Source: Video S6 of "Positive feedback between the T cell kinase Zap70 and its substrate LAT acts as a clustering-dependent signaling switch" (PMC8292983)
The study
The authors use light-controlled proteins to change how the T cell adaptor LAT and the kinase Zap70 are organised in living cells, and monitor downstream signaling.

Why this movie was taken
It takes the approach into T cells. All cells are JCaM2.5, a LAT-deficient human Jurkat T cell line, expressing the calcium sensor GCaMP6f (grey, brighter when calcium rises). Four panels, left to right: JCaM2.5 parental cells without added LAT; LAT-Cry2(BLI), LAT fused to a Cry2 carrying a mutation that makes it insensitive to blue light; LAT-Cry2, LAT fused to the Cry2 domain that clusters in blue light; and LAT-Cry2(BLI) with aCD3, an anti-CD3 antibody that crosslinks the T cell receptor. The same 488 nm laser images GCaMP and delivers the blue light. Images were acquired every 5 s for 3 min; the printed clock (min:s) runs from 00:00 to 03:00. Exactly when antibody was added is not stated. Scale bar 20 µm.

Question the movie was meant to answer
Does GCaMP brightness in individual cells change over the 3 min, and does this differ between the four conditions?

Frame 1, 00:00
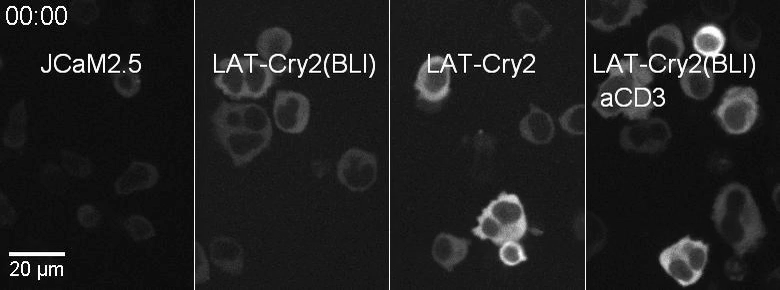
These are Jurkat T cells in which the step from antigen receptor to calcium can be broken and rebuilt. Normally, the engaged receptor recruits Zap70, which phosphorylates LAT. LAT then assembles a complex that activates PLCγ1, whose product IP3 releases calcium from the ER, and store depletion opens Orai channels in the plasma membrane. JCaM2.5 cells lack LAT, so this route is cut. The experiment asks whether clustering LAT with blue light, without deliberate receptor stimulation, is enough to raise calcium. The light-insensitive LAT controls for illumination and for LAT itself, and anti-CD3 tests whether that LAT can still relay a receptor signal.

At 00:00 the cells give only a baseline. GCaMP6f fills the cytoplasm and is weaker in the nuclei, which appear as dark ovals; several cells have two or more such profiles, suggesting lobed or multiple nuclei. Parental cells are uniformly faint, most light-insensitive LAT cells are modest, and the LAT-Cry2 and anti-CD3 groups already mix dim cells with a few very bright ones. Because GCaMP brightness depends on both sensor amount and calcium, these differences could reflect expression, spontaneous calcium, poor health in the small round bright cells, or, with anti-CD3, signaling already begun. Only each cell's change over time can separate these.

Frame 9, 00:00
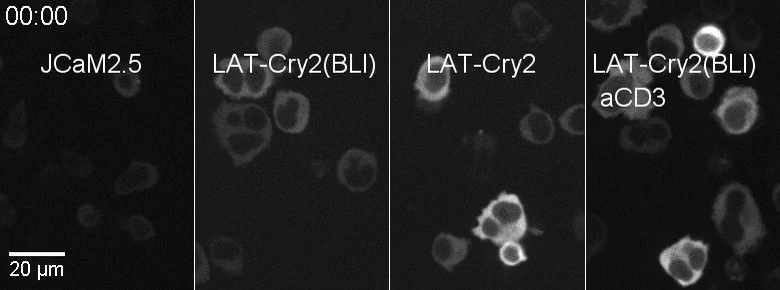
No biological time has passed: the clock still reads 00:00, and every cell in all four conditions keeps the same shape, position and GCaMP6f brightness, so this is the opening time point held on screen. The unchanged cells are therefore not evidence that calcium is stable, nor that clustered LAT or anti-CD3 has failed to act.

The baseline stands as described, including the few very bright cells in the LAT-Cry2 and anti-CD3 groups, whose brightness still cannot be assigned to calcium rather than sensor level. From other work, Cry2 clusters within seconds to a few minutes of blue light, and receptor-triggered calcium in Jurkat cells usually rises within a minute or so, so the 5 s sampling that follows should be fast enough to catch a response in individual cells.

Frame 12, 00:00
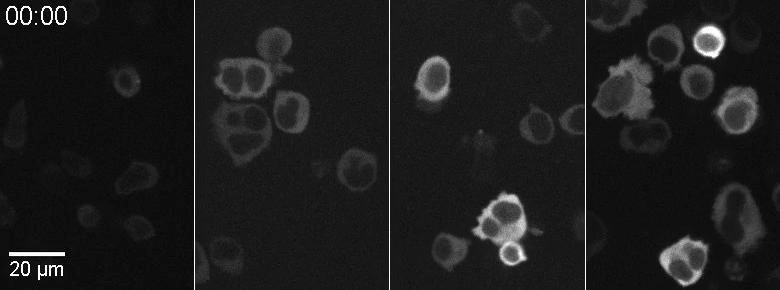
The cells have not moved on: the clock still reads 00:00, and GCaMP6f brightness and cell outlines are the same in all four conditions. Only the titles have gone, so there is still no evidence on calcium responses.

With the titles gone, one cell in the anti-CD3 group can be seen whole. Its nucleus sits to one side, and a broad, scalloped sheet of cytoplasm extends from the other, probably an actin-driven lamella spread on the substrate. In other work, receptor engagement drives such spreading in Jurkat cells, but adhesion alone can also cause it, so the shape does not show that anti-CD3 has already acted. GCaMP6f is only moderate in this cell, while the brightest cell nearby is small and round, so spreading and GCaMP brightness do not go together in these two cells. Differences in sensor level could also explain that contrast.

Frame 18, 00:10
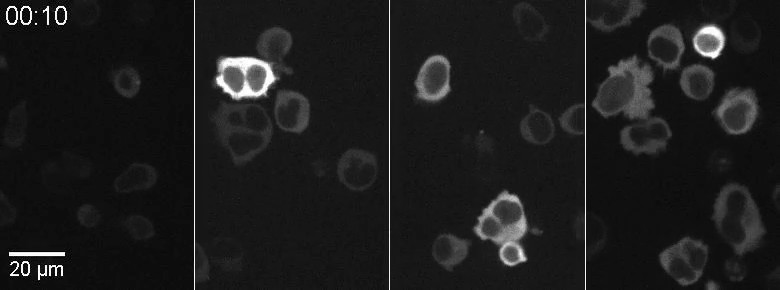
Single cells are now switching cytosolic calcium up and down independently. Between 00:05 and 00:10 one light-insensitive LAT cell, with two nuclear profiles, flares throughout its cytoplasm while the neighbours around it stay dim. GCaMP6f synthesis cannot act in 5 s and the outline barely changes, so calcium must have risen. Since this LAT cannot cluster in light, the rise is probably spontaneous, perhaps from tonic receptor signaling through LAT that triggers regenerative IP3-receptor release and Orai entry.

With anti-CD3, a bright cell with two nuclear profiles falls to moderate by 00:05, and a faint bilobed cell brightens by 00:10. This settles part of the earlier ambiguity: the first cell's starting brightness was largely calcium, since removed, presumably by SERCA and plasma-membrane pumps. These unsynchronised changes could be antibody-driven or spontaneous.

Parental cells stay faint, and LAT-Cry2 cells hold nearly steady, so there is no light-evoked rise yet, although 10 s may be too short for clustering to signal.

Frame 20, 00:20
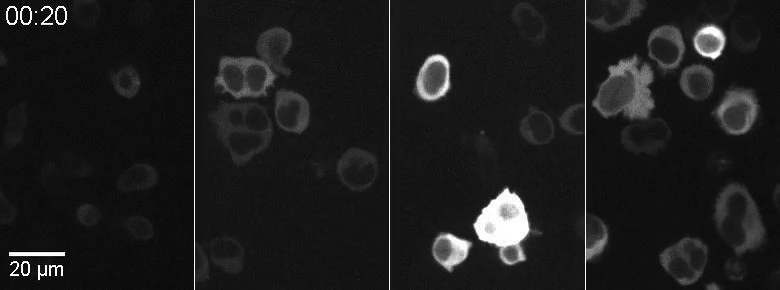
Calcium now surges in the LAT-Cry2 cells, one after another. A dim, pointed cell beside the large one flares about fivefold by 00:15 and is already falling at 00:20, when the large cell with two nuclear profiles flares and an elongated cell brightens. If light is the trigger, Cry2-clustered LAT is probably activating PLCγ1, with each cell firing when its IP3 crosses the release threshold, which would explain the staggered onsets. The small cell touching the large one has faded slowly since 00:00 and shows no rise when its neighbour flares, which argues against a shared signal or a laser fluctuation. Saturation hides the large cell's true peak and may blur its nuclear borders.

The light-insensitive LAT flare decays within 10 s, as expected if pumps outpace a brief release, while another faint cell there brightens modestly. With anti-CD3, the bilobed cell fades and a cell at the field's edge brightens. Because cells with unclusterable LAT also pulse, these few LAT-Cry2 flares suggest, but do not prove, a light response. Parental cells remain faint.

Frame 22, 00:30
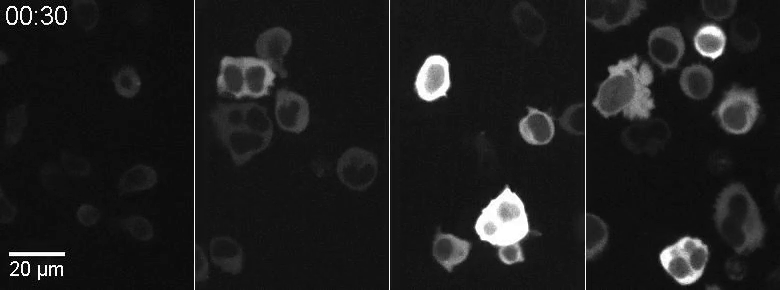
Calcium firing spreads to more LAT-Cry2 cells, each on its own schedule. A dim round cell jumps within 5 s at 00:25 and is already falling at 00:30. The elongated cell climbs to saturation at 00:25, then eases slightly, while the pointed cell that flared first fades but stays above its starting level. Rises this abrupt followed by slower declines fit regenerative IP3-receptor release, then clearance by SERCA and plasma-membrane pumps. The large cell stays saturated for at least 10 s, so Orai entry may be prolonging its signal, although clipping could hide a decline.

With anti-CD3, a cell with several nuclear profiles brightens along one edge at 00:25, then throughout its cytoplasm by 00:30, suggesting a calcium rise that starts locally and spreads. Another cell at the edge of that field fades. One light-insensitive LAT cell with two nuclear profiles brightens only modestly, and parental cells stay faint. The contrast now favours clustered LAT as a trigger, but few cells are in view, and low sensor levels could hide responses in the faintest parental cells.

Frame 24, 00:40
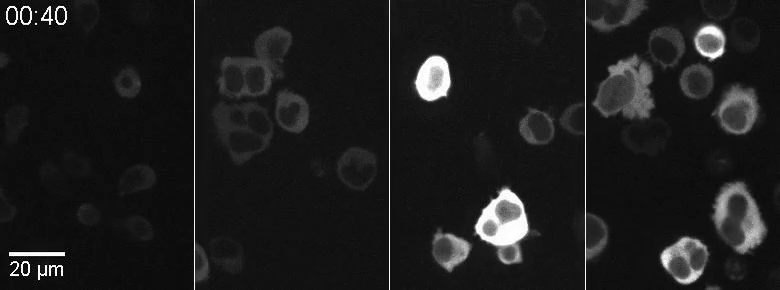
The LAT-Cry2 and light-insensitive cells now differ more in how long calcium stays high than in whether it rises. In the LAT-Cry2 group the large cell has stayed saturated for about 20 s and the elongated cell for about 15 s, probably because ongoing PLCγ1 activity and Orai entry offset the pumps. The large cell's nuclear profiles darken, hinting at a decline that clipping hides in the cytoplasm. The smaller responders fluctuate: the round one keeps fading, while the pointed cell, which flared first, brightens again at 00:35 and eases by 00:40 without returning to its starting level.

Light-insensitive LAT cells still fire, but briefly. The cell with two nuclear profiles falls back over 10 s, and a cell at the field's edge flares at 00:35 and has largely recovered by 00:40.

With anti-CD3, a spread cell with a bilobed nucleus brightens most on one flank at 00:35, then more evenly by 00:40, again suggesting local release that propagates. The multinucleate cell begins to dim. Parental cells remain faint.

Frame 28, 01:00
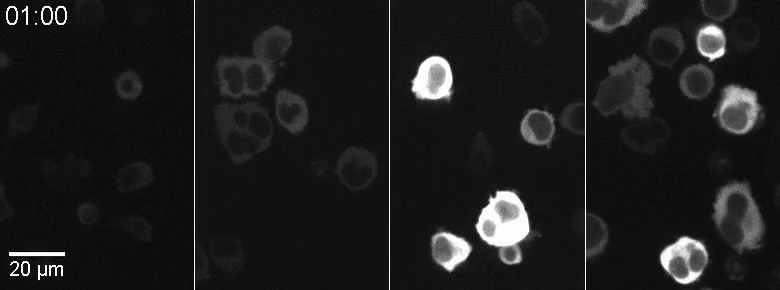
LAT-Cry2 cells keep calcium high while light-insensitive cells manage only small, brief pulses, so the difference in duration widens. The large cell has stayed saturated for about 40 s and the elongated cell for about 35 s, longer than a single store release would probably last, so PLCγ1 activity and Orai entry presumably persist; in other Jurkat cells given anti-CD3, calcium oscillations are small and short-lived without calcium entry (PMC10641176). The pointed cell, the first to flare at 00:15, climbs unevenly back to near saturation by 01:00 without having returned to its starting level, so it too is a sustained responder. A round cell peaks again at 00:45 and drops by 00:50, but also remains raised.

Among light-insensitive cells, one at the field's edge pulses at 00:50 and a faint one beside it flickers at 00:45 and 00:55, each for about 5 s.

With anti-CD3, a cell at the field's edge flares at 00:45, falls by 00:50, flares again at 00:55 and falls by 01:00, suggesting repeated release and clearance, though 5 s sampling barely resolves it. The cell with the lamella dims within 5 s, the spread bilobed cell falls to a still-raised level, and the multinucleate cell re-brightens at 01:00. Parental cells remain faint.

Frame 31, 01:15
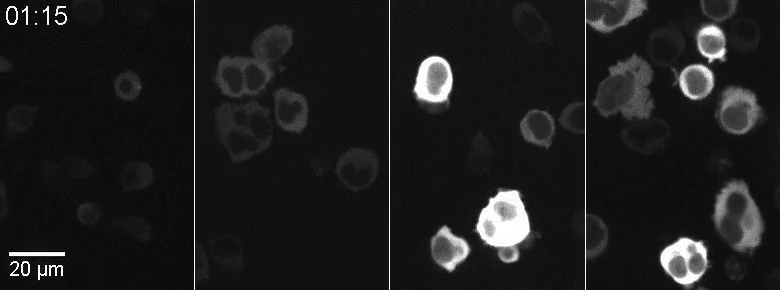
Anti-CD3 cells keep firing as separate calcium pulses. A round cell with a thin cytoplasmic rim brightens modestly at 01:05, saturates by 01:10 and eases slightly by 01:15. A slow start followed by a jump fits IP3-receptor release that becomes regenerative once calcium begins to climb. Its brightening all around the rim shows no local origin, though 5 s sampling could miss one. Meanwhile its faint neighbour drops between 01:05 and 01:10, and the ruffled cell beside it dims to moderate, presumably as SERCA and plasma-membrane pumps outpace release. These opposite changes within one field rule out a common illumination change. The multinucleate cell stays high, so some responses here last too.

In the LAT-Cry2 group, the large cell has now been saturated for about 55 s and the elongated cell for about 50 s, consistent with continuing Orai entry. The pointed cell eases only partly from its 01:00 peak and is still about four times its opening brightness, so a third cell is holding calcium up, with ripples. Light-insensitive LAT cells are almost quiet, with one small flicker in a faint cell at 01:05, and parental cells stay faint.

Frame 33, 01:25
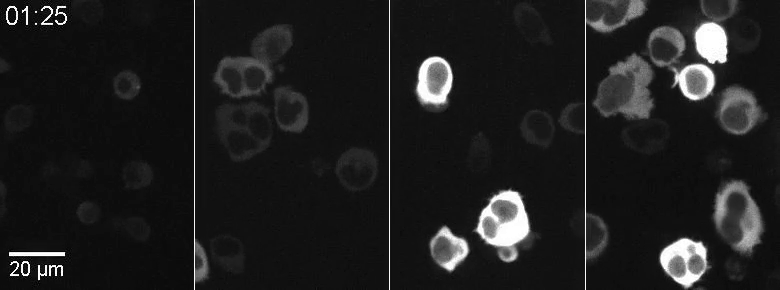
Anti-CD3 cells renew their calcium responses while others stay active. The round cell that had dropped to near invisibility by 01:15 brightens to moderate by 01:20 and holds at 01:25. It had enough GCaMP6f all along, so its darkness reflected low calcium; faintness in parental cells therefore need not mean missing sensor. The small, very bright cell climbs to saturation and its nuclear shadow fills in by 01:25. Calcium may be entering the nucleus through its pores, although clipped cytoplasmic signal above and below the nucleus could also hide it. Because it was bright from the start and is round and knobbly, this could be loss of calcium control in a failing cell rather than receptor signaling.

A light-insensitive LAT cell at the field's edge flares at 01:20 and remains bright at 01:25, so unclustered LAT still permits spontaneous firing after the nearly quiet spell. LAT-Cry2 cells diverge: the large and elongated cells pass a minute near saturation and the pointed cell stays raised, while the round cell fades to its starting level for the first time since its flare at 00:25. The large cell's nuclear profiles become clearer, hinting that its calcium is easing. Parental cells remain faint.

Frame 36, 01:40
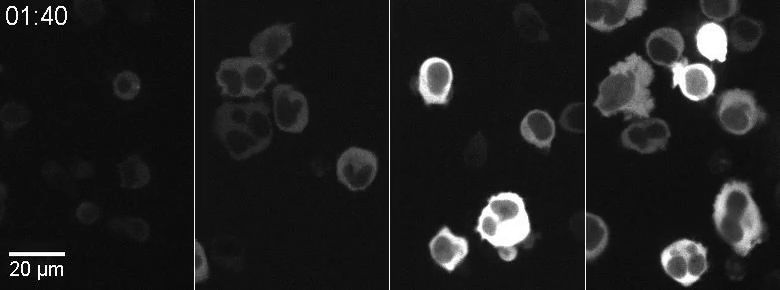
Light-insensitive LAT cells are firing again, and no longer only in short pulses. The cell with two nuclear profiles flares at 01:30, is falling by 01:35 and is back near its starting level by 01:40, when a round cell that had stayed dim brightens throughout its cytoplasm. The cell at the field's edge, however, has stayed about 2.5 to 4 times its early brightness since 01:20, dipping at 01:30 and rising again at 01:35. Unclustered LAT therefore probably supports both isolated IP3-driven release that the pumps clear within about 10 s and, in this cell, repeated release or Orai entry that keeps calcium up for at least 20 s. Duration alone does not separate the two LAT groups.

The LAT-Cry2 round cell, dim at 01:25, jumps again by 01:30, then eases only partly and is still raised at 01:40. The large cell stays saturated, but the elongated cell's cytoplasm drops below saturation in places, so even a long response may be starting to wane as pumping overtakes Orai entry.

With anti-CD3, a faint bilobed cell and a faint cell near the field's edge both brighten by 01:35 and ease slightly, while the multinucleate cell dims from saturation. Parental cells remain faint.

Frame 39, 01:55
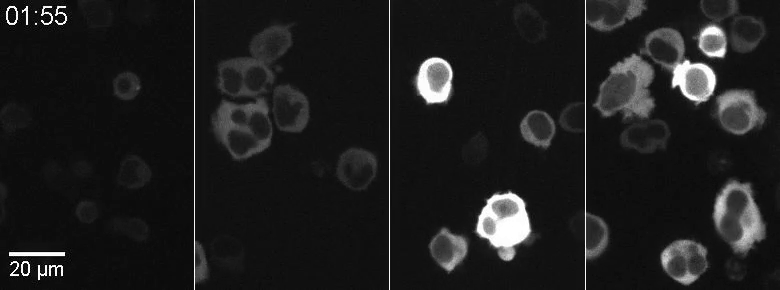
Calcium control returns in the small, very bright anti-CD3 cell: its filled-in nucleus stays bright through 01:45, then darkens over 10 s while the rim remains bright. Pumps and exchangers are presumably lowering calcium again, which weakens the earlier suggestion that this cell was irreversibly failing. Its round, bright neighbour stays saturated, while the faint bilobed cell and the multinucleate cell dim, so clearance is still set cell by cell.

In the LAT-Cry2 group, the elongated cell drops clearly below saturation at 01:50 and re-saturates within 5 s. Its long response was therefore not simply waning, as I suggested. Sustained PLCγ1 activity probably keeps driving fresh IP3-receptor release on top of Orai entry. The large cell stays clipped, and the pointed cell falls back to moderate, still more than twice its opening brightness.

Among light-insensitive LAT cells, the round cell fades by 01:50 as the cell with several nuclear profiles begins to brighten, climbing further by 01:55. The cell at the field's edge has now been raised, with dips, for about 35 s, so at least one cell sustains calcium without light-clusterable LAT. Parental cells stay faint.

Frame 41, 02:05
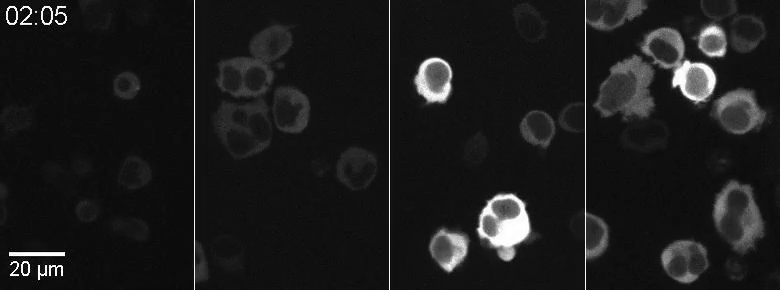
Light-insensitive LAT cells finish two kinds of response. The cell with several nuclear profiles, still bright at 01:55, dims by 02:00 and is faint at 02:05, a short pulse that SERCA and plasma-membrane pumps clear within about 10 s. The cell at the field's edge falls at 02:00 to near its early level, ending a rise that had lasted about 35 s. Unclustered LAT probably keeps PLCγ1 active only briefly in most cells, but this one shows that longer bouts are possible.

In LAT-Cry2 cells calcium is still held up. The large cell's cytoplasm stays clipped, but its nuclear profiles darken and sharpen, suggesting a partial decline from a higher, hidden peak. The elongated cell eases below saturation at one end by 02:05, as the pointed cell climbs again; the pointed cell's calcium swings repeatedly on a raised base and does not return to its starting level.

With anti-CD3, a cell at the field's edge flares at 02:00 and falls by 02:05, the faint bilobed cell drops to near invisibility, and the spread bilobed cell dims. A round cell meanwhile brightens, so the pulses remain unsynchronised. Parental cells remain faint.

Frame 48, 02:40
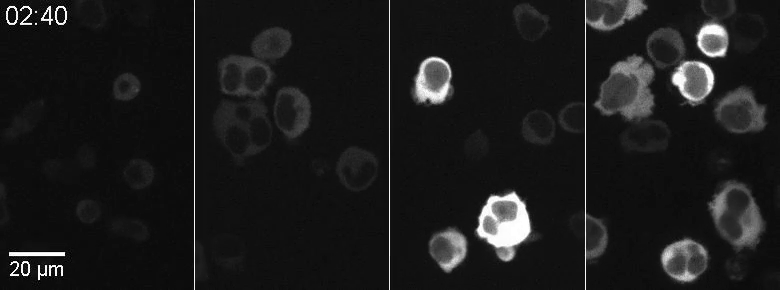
Calcium in the anti-CD3 cells is a balance between supply and clearance, and either side can win quickly. A round cell holds moderate GCaMP6f through 02:35, then drops sharply by 02:40. Its earlier level was therefore being actively maintained, probably by Orai entry or repeated release, until SERCA and plasma-membrane pumps prevailed. Meanwhile a cell with several nuclear profiles brightens in proportion across its whole cytoplasm at 02:15, saturates in its brightest part by 02:30 and falls back by 02:40, as a small round cell climbs. Its brighter flank is a standing feature, probably thicker cytoplasm, so this rise shows no local origin.

LAT-Cry2 cells still combine long responses with pulses. The large cell stays clipped for over two minutes, while the elongated cell's one end dims, then re-brightens by 02:35. The round cell, back at its starting level since 02:10, pulses for about 5 s at 02:25, and a faint cell at the field's edge rises to a 02:30 peak, staying partly raised: another late responder. The pointed cell peaks at 02:15, sinks by 02:25 and partly recovers, remaining above twice its opening brightness.

Among light-insensitive LAT cells, only one edge cell flares, at 02:10, and has dimmed by 02:15. Parental cells remain faint, though one changes shape, so that cell at least appears alive.

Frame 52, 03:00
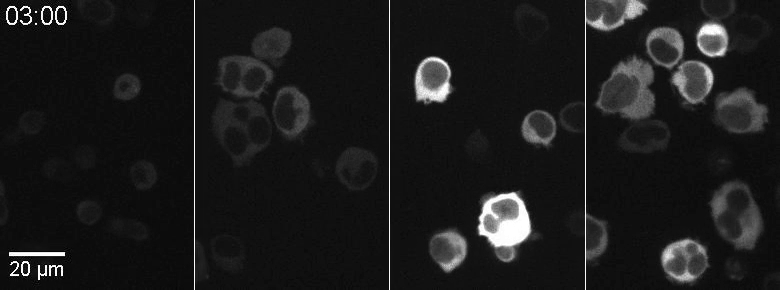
LAT-Cry2 cells still renew their calcium responses as the movie ends. The round cell, which has already flared several times, climbs in steps from 02:45 and is still raised at 03:00, slower than its earlier jumps, perhaps because release or Orai entry only slightly outpaces the pumps. The elongated cell re-saturates at 02:50, then eases. The large cell has stayed clipped for about 2 min 40 s and the pointed cell is still nearly three times its opening brightness, whereas the late responder at the field's edge fades.

With anti-CD3, the faint bilobed cell flares by 02:45 and fades over about 10 s, and the spread bilobed cell dims further. The round cell that dropped at 02:40 recovers by 03:00, so its signaling had only paused. Two bright round cells ease.

One light-insensitive LAT cell pulses at 02:55 and has dimmed by 03:00, while parental cells stay faint. LAT without light clustering thus permits mostly brief firing, with one longer bout at the field's edge, and clustering probably makes sustained calcium stronger and more common. Few cells, uneven sensor levels and clipping limit that conclusion, and without a dark LAT-Cry2 control, light dependence rests on the insensitive mutant.

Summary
In T cells, LAT couples the antigen receptor and Zap70 to PLCγ1, whose IP3 releases ER calcium; Orai entry can then sustain the rise while pumps clear it. JCaM2.5 cells lack LAT, and the parental cells stay faint throughout. Light-insensitive LAT cells fire mostly isolated pulses of about 5–15 s, starting at 00:10 and recurring to 02:55. One at the field's edge is an exception: it stays raised, with dips, for about 35 s from 01:20.

LAT-Cry2 cells begin flaring between 00:15 and 00:25: the pointed cell, then the large cell, then the elongated and round cells. The large cell is saturated from 00:20 to 03:00. The elongated cell saturates at 00:25 and stays high with dips. The pointed cell swings but never falls below about twice its opening brightness. The round cell rises repeatedly, with returns to its starting level, and an edge cell responds late. Clustered LAT probably keeps PLCγ1 active, but neither clustering nor PLCγ1 activity is visible here.

With anti-CD3, some cells are already bright at 00:00. Many then rise, fall and rise again without synchrony, as expected if release and entry compete with SERCA and plasma-membrane pumps in each cell separately.

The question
Yes: GCaMP6f brightness changes within individual cells, and the pattern differs between conditions. Parental cells show no clear change. About five of seven light-insensitive cells at least double at some time, as do about five of seven LAT-Cry2 cells, so these groups differ mainly in strength and duration. Light-insensitive rises are mostly brief (two-profile cell at 00:10; several-profile cell at 01:55, faint by 02:05). Three LAT-Cry2 cells rise between 00:15 and 00:25 and stay up for most or all of the movie (00:10 versus 00:25, then 01:00 to 03:00). Most anti-CD3 cells rise, some repeatedly (edge cell at 00:45 and 00:55) and some for long periods (round cell from 01:10).

The movie answers the question partly. The changes are clear, but ranking the conditions is weak: there are few cells, sensor levels are uneven, bright cells clip, some began bright, and one light-insensitive cell also sustained its signal. Light as the cause is supported by the insensitive mutant, without a dark LAT-Cry2 control.

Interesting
First, light-insensitive LAT cells pulse without added antibody, whereas parental cells do not visibly pulse. LAT may relay tonic receptor signaling; LAT-dependent basal signals are known in Jurkat lines (PMC3180458). The brightest parental cell starts about as bright as light-insensitive cells that later rise three- to fourfold, yet it stays flat, so low sensor is unlikely to explain that cell if the panels share a display scale. It could still hide pulses in fainter ones. Test with a Zap70 or PLC inhibitor, and check parental GCaMP6f with ionomycin.

Second, LAT-Cry2 cells differ greatly in duration: the large cell stays clipped, the pointed cell swings on a raised base, and the round cell returns to its start between bouts. Cluster size, LAT amount or Orai entry could set this. The variation is clear, but its cause is a guess. Image tagged LAT with a ratiometric calcium sensor, remove external calcium, and switch the light off.

Third, two anti-CD3 cells with lobed or multiple nuclei brighten first in one region (00:25, 00:35), before the rest of the cytoplasm catches up 5 s later. Release may start near a local receptor contact or ER domain; local calcium signals are known to precede global ones in T cells (PMC5411426). Relative to each cell's own earlier brightness the rise is regional, so thickness alone does not explain it, but 5 s sampling catches only one frame of each. Other rises look uniform. Fast volumetric imaging with labelled receptor and ER would test it.

